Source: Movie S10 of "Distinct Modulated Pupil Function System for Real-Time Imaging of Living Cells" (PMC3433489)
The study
The authors build a microscope add-on (DiMPS) that changes the pupil function in the detection path with liquid crystal mirror arrays, and test it on beads and cells. In its subtractive mode (siDiMPS), two images taken through different ring masks are subtracted from each other.

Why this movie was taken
It is part of the high-frame-rate test of siDiMPS on single particles. Cell-surface E-cadherin, a cell adhesion molecule, was labelled with an antibody and then quantum dots (emission peak 605 nm), and filmed at 25°C. Bright spots report quantum dots; the yellowish colour is taken to be display colour only. The cell line is not stated for this experiment; it is probably mouse fibroblasts (L cells) expressing E-cadherin. Single small panel, no printed clock or scale bar. Exposure 1.942 ms, 500 frames per second (2 ms per frame). Stated pixel size 65.2 nm; the picture looks enlarged, so this probably refers to the coarse blocks, not the file's pixels.

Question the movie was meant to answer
How do quantum-dot-labelled E-cadherin molecules on the membrane behave over milliseconds?

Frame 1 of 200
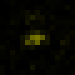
E-cadherin is a single-pass membrane protein whose outer domains bind cadherins on neighbouring cells, while its cytoplasmic tail binds catenins that can link it to actin. Away from contacts, individual molecules and small clusters diffuse in the plasma membrane; in other work, the cortical actin meshwork slows or temporarily confines them, and actin-linked cadherins can be nearly immobile. Here an antibody carries a quantum dot on the extracellular part, so the dot reports where the cadherin is, with some slack from the linker and possible cross-linking of several cadherins. At 2 ms per frame, the 0.4 s recording probes whether the molecule wanders freely, jitters within a small zone or stays tethered, and whether the dot blinks.

At the start, one labelled E-cadherin, or a small cluster, is emitting from a membrane patch about 1 µm across, if each coarse block is 65 nm. Its signal spans roughly 260 nm by 130 nm, so it is a blurred image of a nanometre-scale dot, not the protein's size. The ragged outline probably reflects few photons in a 2 ms exposure, although two close dots are possible. Faint surrounding blocks look like noise. One frame cannot tell whether the cadherin is mobile or anchored.

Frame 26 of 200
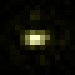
The labelled E-cadherin stays almost in place over these 50 ms: the centre of its signal remains within about one block, roughly 65 nm, with no steady drift. A molecule diffusing at 1 µm²/s, a deliberately fast yardstick, would typically travel some 450 nm in this time. Even phospholipids in intact cell membranes, measured at about 0.2–0.45 µm²/s depending on temperature [PMC4265843], would cover 200–300 nm. This cadherin is therefore slow, confined or tethered, probably by the cortical actin meshwork, by catenin links to actin, or by antibody cross-linking. Slow diffusion of around 0.02 µm²/s or less would look similar.

What changes is the quantum dot's emission, which rises for a few milliseconds, dims, recovers in steps and is now the strongest yet. Blinking, including dark periods shorter than one exposure, is the likeliest cause, so the brightening need not mean more E-cadherin has gathered. A second dot switching on nearby, or movement in depth, could also contribute. The signal is less ragged now that it is bright, as expected if few photons shaped the first outline, but it is also slightly longer along one axis than in the dim frames, so brightness does not make it more compact.

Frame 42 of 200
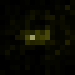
The labelled E-cadherin keeps its place for another 32 ms while its quantum dot flickers and its signal slowly lengthens. Emission falls to about a third by 64 ms, recovers most of the way by 70 ms, holds through 80 ms and then roughly halves in the last 2 ms. Intermittent blinking fits this better than a smooth departure of the protein. Endocytosis takes far longer than this, and free diffusion at 1 µm²/s would have carried the cadherin roughly 360 nm. Holding within about one block for some 80 ms suggests effective diffusion near or below 0.01 µm²/s, or confinement. Actin linkage, the cortical meshwork and antibody cross-linking remain indistinguishable.

Single intense blocks appear at different ends of the signal, but the fainter footprint does not follow them, so they probably reflect photon or detector noise rather than cadherin hopping. The footprint itself widens by roughly a quarter to a third along its long axis and not across it, while its centre stays put. Two nearby dots of changing brightness, rapid motion back and forth along one axis, or an optical change that acts along one axis could produce that; photon scarcity alone would not give a steady trend.

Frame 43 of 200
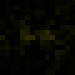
The quantum dot on this E-cadherin dims again within one 2 ms frame, to about half the light of the frame before, and what is left spreads into two faint patches about 260 nm apart, one on each side of the old centre. The protein itself has probably stayed put: even free diffusion at 1 µm²/s would carry it only about 90 nm in that time, and the midpoint of the two patches is still within about one block of its site. A charged or trapped state, in which the nanocrystal loses its energy without emitting light, can explain the lost light.

It does not by itself explain the split, because a blink should leave a dimmer copy of the same central signal. The two patches lie along the axis on which the signal had been lengthening, and the gap looks deeper than photon noise. Two nearby dots, rapid back-and-forth motion along that axis within the exposure, or an effect of the optics or image subtraction are possible. One frame cannot choose between them, and with light this weak E-cadherin's position is poorly known.

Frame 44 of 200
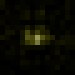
The labelled E-cadherin was still in place: its quantum dot's light more than doubles within 2 ms, and a single uneven patch returns at the same membrane site, within about one block. One dim frame between brighter ones fits a brief, partial blink, with the nanocrystal shedding its trapped charge and emitting again. Loss of the protein, or replacement by another labelled cadherin at the same spot, would be very unlikely this fast. The return also rules out permanent bleaching of the dot.

The strongest emission now fills the centre that was dim one frame earlier. Two fixed dots would keep their gap, so this weighs against them, though two dots changing brightness are not excluded. The gap was deeper than photon noise alone would readily give, so something probably spread the light for a moment: rapid motion along one axis, or an optical or subtraction effect.

Over these few milliseconds even free diffusion would carry the cadherin only about 90–130 nm, so the case for confinement or tethering still rests on its holding this site for some 86 ms.

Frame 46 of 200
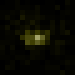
The labelled E-cadherin still holds its site, now for about 90 ms, while its quantum dot emits through three consecutive frames, brightening and then dimming partway without going dark again. The strongest emission stays in the same block throughout, so only the light output visibly changed. Free diffusion at 1 µm²/s would typically cover about 130 nm, or two blocks, in 4 ms; this short stay adds modest support for slow, confined or tethered motion, but does not show what holds the cadherin.

The intermediate brightness probably reflects dark periods shorter than the exposure or a weakly emitting state of the nanocrystal, plus photon noise.

Both ends of the elongated signal brighten and dim together. Two dots blinking independently would more often brighten one end alone, so this slightly favours a single dot spread by the optics, though two very close dots remain possible.

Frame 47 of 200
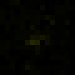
The quantum dot on this E-cadherin blinks nearly off, 8 ms after its previous dip and after three emitting frames. The drop takes one 2 ms frame and goes deeper than the earlier one, leaving about a sixth of the light, so the nanocrystal has probably fallen into a charged or trapped non-emitting state, while the cadherin has had little time to move. Repeated brief blinks like this are typical of single quantum dots.

Two independent dots would both have to go dark within the same frame, so this favours a single dot, though a weak second one could hide in the remnant.

The remnant lies within the former footprint as one cluster, without the two patches of the earlier dip. It fits a dot on for part of the exposure, a weakly emitting state or local autofluorescence. Its brightest block is displaced by about one block in each direction, but the remnant's centre is not clearly shifted and the photons are few, so this is no evidence that E-cadherin stepped. Confinement is neither strengthened nor weakened here.

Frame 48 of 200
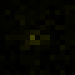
The quantum dot on this E-cadherin stays mostly dark for a second consecutive frame, so this dim spell lasts roughly twice as long as the earlier one-frame dip. In other work, single quantum dots show off-times spread over several decades in time [PMC3497283], so unequal spells are expected from a nanocrystal trapping and releasing charge.

The weak remnant is still there and stronger by roughly three quarters. One block supplies about a third of the gain and the rest is spread through the cluster, so this looks like a small flicker in real emission. It still amounts to less than a third of the light before the spell, too little to call a return. Because it sits at the cadherin's site in both dim frames, it is probably real light rather than chance noise. A weakly emitting state, or flickering faster than the exposure, fits well; local autofluorescence remains possible.

Its brightest block moves by one and a dark block sits beside it, but with so few photons, and image subtraction, neither shows that E-cadherin moved or that two dots are present. The evidence for confinement is unchanged.

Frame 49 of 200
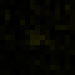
The quantum dot on this E-cadherin remains in its dim spell for a third consecutive frame, about 6 ms in all, and its light falls back to roughly the level of the first dim frame. The nanocrystal is probably still charged or trapped and losing its energy without emitting much light. The single brighter block of the previous frame is gone, so that small flicker was no start of recovery.

A compact cluster only slightly above the background noise persists at the cadherin's site. Steady autofluorescence can contribute no more than the lowest level in these three frames, so the extra light of the previous frame was probably dot emission or photon noise. What is left could be a weakly emitting state, very brief on-periods or local autofluorescence.

The dark block inside the previous remnant has filled in, which supports noise or image subtraction over two separate dots there. The cluster overlaps the earlier footprint, so nothing suggests that E-cadherin left, but light this weak adds little to the case for confinement.

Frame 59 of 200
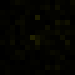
The quantum dot on this E-cadherin goes fully dark and may be just starting to emit again. Within 2 ms the remnant at the cadherin's site sinks into the background, and no signal stands out there for about 18 ms. The nanocrystal has probably passed from weak emission into a deeper charged or trapped state.

Steady local autofluorescence, which I had kept open, would not have vanished, so the remnant was probably mostly dim or intermittent dot emission.

Now three touching blocks brighten inside the old footprint. A lone block elsewhere is about as bright, so noise could explain part of this, but a cluster at this site suggests a weak, brief return. If so, the cadherin is within about one block of its site after 20 ms, when free diffusion at 1 µm²/s would typically carry it some 280 nm. That would modestly support confinement or tethering, but during the dark gap the cadherin's position was unknown.

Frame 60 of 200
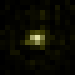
The quantum dot on this E-cadherin switches strongly back on within one 2 ms frame, ending a dim-to-dark spell of about 26 ms. The nanocrystal has probably released its trapped charge and resumed emitting. Permanent bleaching is ruled out for this longer spell too, and so abrupt a return fits blinking better than the cadherin drifting back into focus.

The strongest emission overlaps the three weak blocks of the previous frame, so they were probably real light, perhaps from a dot that came on late in that exposure.

The cadherin reappears within about one block of its old site, 28 ms after it was last bright, when free diffusion at 1 µm²/s would typically carry it some 330 nm. This strengthens the case for slow, confined or tethered motion over about 118 ms, though a brief excursion while dark would be missed. The single peak fits one dot, but its uneven, slightly elongated surround still allows two.

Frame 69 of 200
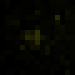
The quantum dot on this E-cadherin emits for about 18 ms, then sinks to a faint remnant, while the cadherin holds its site. Emission switches on, climbs for another 2–4 ms, stays strong until about 130 ms, slips to roughly three quarters for three frames, and collapses to about a fifth within the last 2 ms. Steps this uneven fit a nanocrystal cycling through charged or trapped states better than the protein leaving the membrane.

The strongest emission stays within about one block throughout the emitting spell, when free diffusion at 1 µm²/s would typically cover some 270 nm in 18 ms. Slow, confined or tethered motion is thus supported over about 136 ms.

The signal is only mildly longer than wide when the dot comes on, then stretches along one axis as it dims. Fixed optical blur alone would not explain a changing elongation. Photon noise, small rapid motion along that axis, or a weak second dot remain possible; the two-part remnant is too faint to decide.

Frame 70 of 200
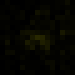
The quantum dot on this E-cadherin stays in its dim state for another 2 ms, with a remnant slightly weaker at its peak but still clustered at the cadherin's site. The nanocrystal is probably still charged or trapped, emitting weakly or in bursts shorter than the exposure, as in its earlier dim spell. The remnant is probably real light, because it persists here while the equally bright lone block seen elsewhere one frame ago has gone.

The two-part pattern has not lasted: the strongest light now forms an uneven arc across and beside the old gap, so the split was probably photon noise or image subtraction rather than two dots.

The centre of the remnant seems to shift by about one block. Free diffusion at 1 µm²/s would typically cover some 90 nm in 2 ms, but so would localisation error with this few photons, so the shift neither shows a step by E-cadherin nor weakens the case for confinement.

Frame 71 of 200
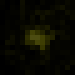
The quantum dot on this E-cadherin starts emitting again after about 4 ms in its dim state, though only partly: its strongest light roughly doubles in one 2 ms frame but remains modest. The nanocrystal has probably released its trapped charge partway through the exposure, or entered a state of intermediate emission. Photon noise alone is unlikely, because about a dozen touching blocks brighten together at the cadherin's site and nowhere else.

The new emission fills the gap under the previous arc, further evidence that the gap came from noise or image subtraction rather than from two separated dots. The signal still stretches obliquely, so a weak second dot or small jitter remains possible.

The cadherin is still within about one block of its site at about 140 ms, consistent with slow, confined or tethered motion. The centre moves by less than a block since the last frame, within localisation error, so no step by the protein is shown.

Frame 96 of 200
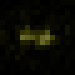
The labelled E-cadherin holds its site while its quantum dot keeps cycling: strong within 6 ms, nearly dark for a single frame at 156 ms, then bright again from 158 ms to 188 ms with one partial dip. In each clear emitting phase the centre stays within about one block, whereas free diffusion at 1 µm²/s would typically cover some 400 nm in 42 ms. Slow, confined or tethered motion is further supported, though not its cause.

In the last 2 ms the light falls by about a third and the compact spot divides into two patches roughly 240 nm apart, either side of the old peak. Their common centre has barely shifted, so this is not a clear step by E-cadherin. The patches are far too bright for photon noise, and the spacing nearly matches that of the faint split at 84 ms. Two dots are possible again, but neither patch matches the single central peak seen one frame earlier. The spread is along one axis only, so simple defocus, which should widen the spot in every direction, is not enough. Rapid motion along that axis within the exposure, or imbalanced subtraction, is a plausible guess.

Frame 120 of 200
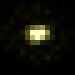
The labelled E-cadherin's site itself moves: between about 190 and 236 ms its signal shifts by roughly 50 nm, gradually and in one direction, and by 238 ms the dot emits strongly from a compact spot at the new place. Free diffusion at 1 µm²/s would typically cover some 440 nm in 48 ms, so motion is still slow or restrained. The pace, about 1 µm/s, is an order of magnitude above actin flow at the edge of fibroblasts, about 50 nm/s [PMC5299216], so cortical actin carrying the cadherin along is unlikely. A step to a neighbouring tether, a membrane movement, or drift of the cell or stage remain possible.

The shift begins while the signal is split. The two patches persist for about 22 ms at a constant spacing near 260 nm, brightening and dimming together, then close up over the next 20 ms into one peak between them. Two independently blinking dots would not do this, and a momentary subtraction error would not last so long. The spot widens along one axis only, so a simple change of depth does not explain it either. Rapid shaking along that axis while the cell or stage moved fits both events, but this is a guess. Blinking probably still explains much of the flicker.

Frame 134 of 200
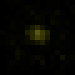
The labelled E-cadherin keeps its new site to about 266 ms, its centre scattering by only some 5–7 nm along each axis while the dot is bright. Emission is strong for most of the last 28 ms, dips to about half for two frames around 254 ms, recovers to near its strongest, then falls to a quarter within the final 2 ms. Free diffusion at 1 µm²/s would typically cover some 330 nm. The gradual shift of the previous interval has therefore stopped, as expected if the cadherin, or the whole cell, came to rest at a second position. Slow, confined or tethered motion is again supported, but actin linkage, cortical corralling and antibody cross-linking still cannot be told apart.

This time the dimmed signal keeps a single central peak with no gap, so the nanocrystal has probably entered a weakly emitting state, or blinks within the exposure, without anything spreading its light. Dimming therefore need not split the signal, which further weakens the idea that a blink alone unbalances the subtraction. The earlier two-part phase probably had a separate cause.

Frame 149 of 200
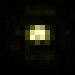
The labelled E-cadherin keeps its site to about 296 ms while its quantum dot goes through three strong emitting spells. Emission is restored within 2 ms of the weak state and stays strong for 8 ms, falls to less than half within one frame, returns for 4 ms, falls to about a third, and then climbs again over 6–8 ms to the strong level it has now. Such rapid, repeated reversals at one spot fit a nanocrystal gaining and losing trapped charge better than cadherin gathering and dispersing.

The centre stays within about one block throughout, whereas free diffusion at 1 µm²/s would typically cover some 350 nm in 30 ms. This extends the case for slow, confined or tethered motion at the second position, without revealing the cause. In the dim frames the brightest block shifts and the shape changes without a consistent direction, so photon noise explains this better than steps by the protein.

Faint bands about 300 nm to either side appear mainly when the dot is bright; they are probably diffraction side lobes, not neighbouring cadherins.

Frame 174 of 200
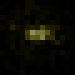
The labelled E-cadherin keeps its site to about 346 ms while its quantum dot goes from a long strong emitting phase into weaker output. Emission is bright in every frame for the first 30 ms, falls to less than half by 334 ms, recovers for 4 ms and then drops to about half again. Graded levels like these probably reflect rapid blinking averaged within an exposure, or weakly emitting states of the nanocrystal.

The signal's centre stays within about one block, whereas free diffusion at 1 µm²/s would typically cover some 450 nm in 50 ms. Over the whole recording, the rough estimate of effective diffusion is about 0.003 µm²/s or less if motion is unconfined, even with the earlier shift included. Confinement or tethering would look the same.

At 334 ms the dimmed signal splits for a single frame into two patches some 230 nm apart along the earlier long axis, then returns to one central peak within 4 ms. The same split has now appeared three times with a similar spacing. That is hard to reconcile with chance photon noise, and so quick a recovery argues against two fixed dots. Later dim frames are lengthened along the same axis but have no clear gap.

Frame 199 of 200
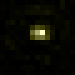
The labelled E-cadherin still holds the second position at about 396 ms, some 75 nm from where it began: most of that came in the earlier shift, with a slow further creep of under 20 nm since. Free diffusion at 1 µm²/s would typically carry it some 450 nm in this interval and about 1.3 µm, beyond this patch, in the whole movie; even a membrane phospholipid would usually travel several hundred nanometres. Its quantum dot emits in every frame, sinks to about a quarter of its strongest around 350 ms, then flickers at roughly half strength and finishes there.

Actin-bounded compartments in several cell types are about 60–90 nm across for phospholipids [PMC4265843]. While bright, this cadherin's centre scatters by only some 5–10 nm along each axis. A molecule roaming slowly through such a compartment should wander more, although very fast roaming would be averaged out within each exposure. Tethering to actin, or strong slowing by clustering or antibody cross-linking, is therefore probably likelier than loose corralling.

The signal is lengthened along the earlier direction at first and then becomes compact. Two fixed dots would not easily do this; photon noise or small jitter fits better.

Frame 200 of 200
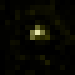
The labelled E-cadherin shows no clear movement in this last 2 ms, and its quantum dot stays on, about a fifth dimmer overall. The brightest block moves over by one, but the centre of the whole signal shifts by only about a third of a block, roughly 20 nm. That is not much beyond the scatter from frame to frame with so few photons, so the uneven new outline is probably noise rather than a step by the protein.

The recording therefore ends at about 398 ms with the cadherin some 75 nm from its starting site, its dot having blinked repeatedly without being lost. Tethering to actin or strong slowing by clustering or antibody cross-linking remains likely, but the earlier notes omitted other explanations. A dot stuck non-specifically to the glass or to the cell surface would hold still and blink in the same way. The label can also slow its target: B cell receptors carrying quantum dots on antibody fragments diffused about 35-fold more slowly than the same receptors carrying a small dye [PMC5595841]. Without comparing other dots, or disrupting actin, this single particle cannot show which restraint is acting.

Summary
E-cadherin joins neighbouring cells through its outer domains and connects to actin through catenins, so its membrane mobility depends on cytoskeletal links, clustering and antibody cross-linking. The quantum dot reports position with some linker slack.

Over about 398 ms, the labelled cadherin stays within roughly 100 nm, whereas free diffusion at 1 µm²/s would typically carry it 1.3 µm, and a phospholipid in an intact membrane (about 0.2–0.45 µm²/s, PMC4265843) some 560–850 nm. It holds one site until about 190 ms, shifts roughly 50 nm in one direction by about 236 ms, then holds a second site with a slow creep of under 20 nm. It ends about 75 nm from its start. In the bright, steady phases its centre scatters by only some 5–10 nm along each axis.

Meanwhile the dot blinks. It dims and splits for one frame at 84 ms, is dim to dark from 92 to 116 ms, with about 18 ms fully dark, and returns strongly at 118 ms. It is nearly dark at 136–138 and 156 ms, takes a two-part form from 190 to about 210 ms, and is bright and compact by 238 ms. It flickers through several levels until the end, splitting again for one frame at 334 ms, and is still emitting at about half strength.

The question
The movie partly answers it. This one labelled E-cadherin, or small cluster, is nearly immobile over milliseconds while its dot blinks: frames 47–60 show the blinking, and frames 1, 46 and 60 the steady early site. Frames 120 and 200 show the later, shifted site. Effective diffusion is roughly 0.004 µm²/s or less, a loose estimate from one particle. The movie does not show why it is held: actin tethering, clustering, cross-linking, slowing by the quantum dot itself (reported for B cell receptors, PMC5595841) and a non-specifically stuck dot all remain possible. Nor can it represent the whole population. It does show that one dot can be followed, with dark gaps, at 2 ms per frame.

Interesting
1. The 50 nm shift between about 190 and 236 ms is directed and lasting. At about 1 µm/s it is some tenfold faster than actin flow in fibroblasts (about 50 nm/s, PMC5299216; at most about 7 µm/min, PMC2535565), so creeping with cortical actin is unlikely. A step between tethers, a membrane movement or stage drift could explain it; in a companion recording the whole field moves during part of the movie, so drift is a real possibility. I am confident of the shift, not its cause. Track a fixed bead alongside, and disrupt actin or use tail-deleted E-cadherin.

2. The signal forms two patches at 84 ms, from 190 to about 210 ms, and at 334 ms, each time along the same axis and 230–280 nm apart. In the long episode both ends brighten and dim together, and between episodes a single peak lies midway, so two fixed dots are unlikely. The spot widens along one axis only, so simple defocus is not enough. Rapid shaking along that axis, or an effect of the optics or subtraction, is my best guess, with low confidence. Save both component images, and compare dots fixed on glass.

3. The dot has intermediate levels and dark spells from 2 to about 26 ms. Charge trapping is likely, with dark periods shorter than the exposure averaged in; I am fairly confident. Intermediate states and widely spread off-times are known from other dots (PMC3497283). Such gaps could hide brief cadherin excursions. Test with blink-suppressed dots or monovalent labels, which also reduce cross-linking.

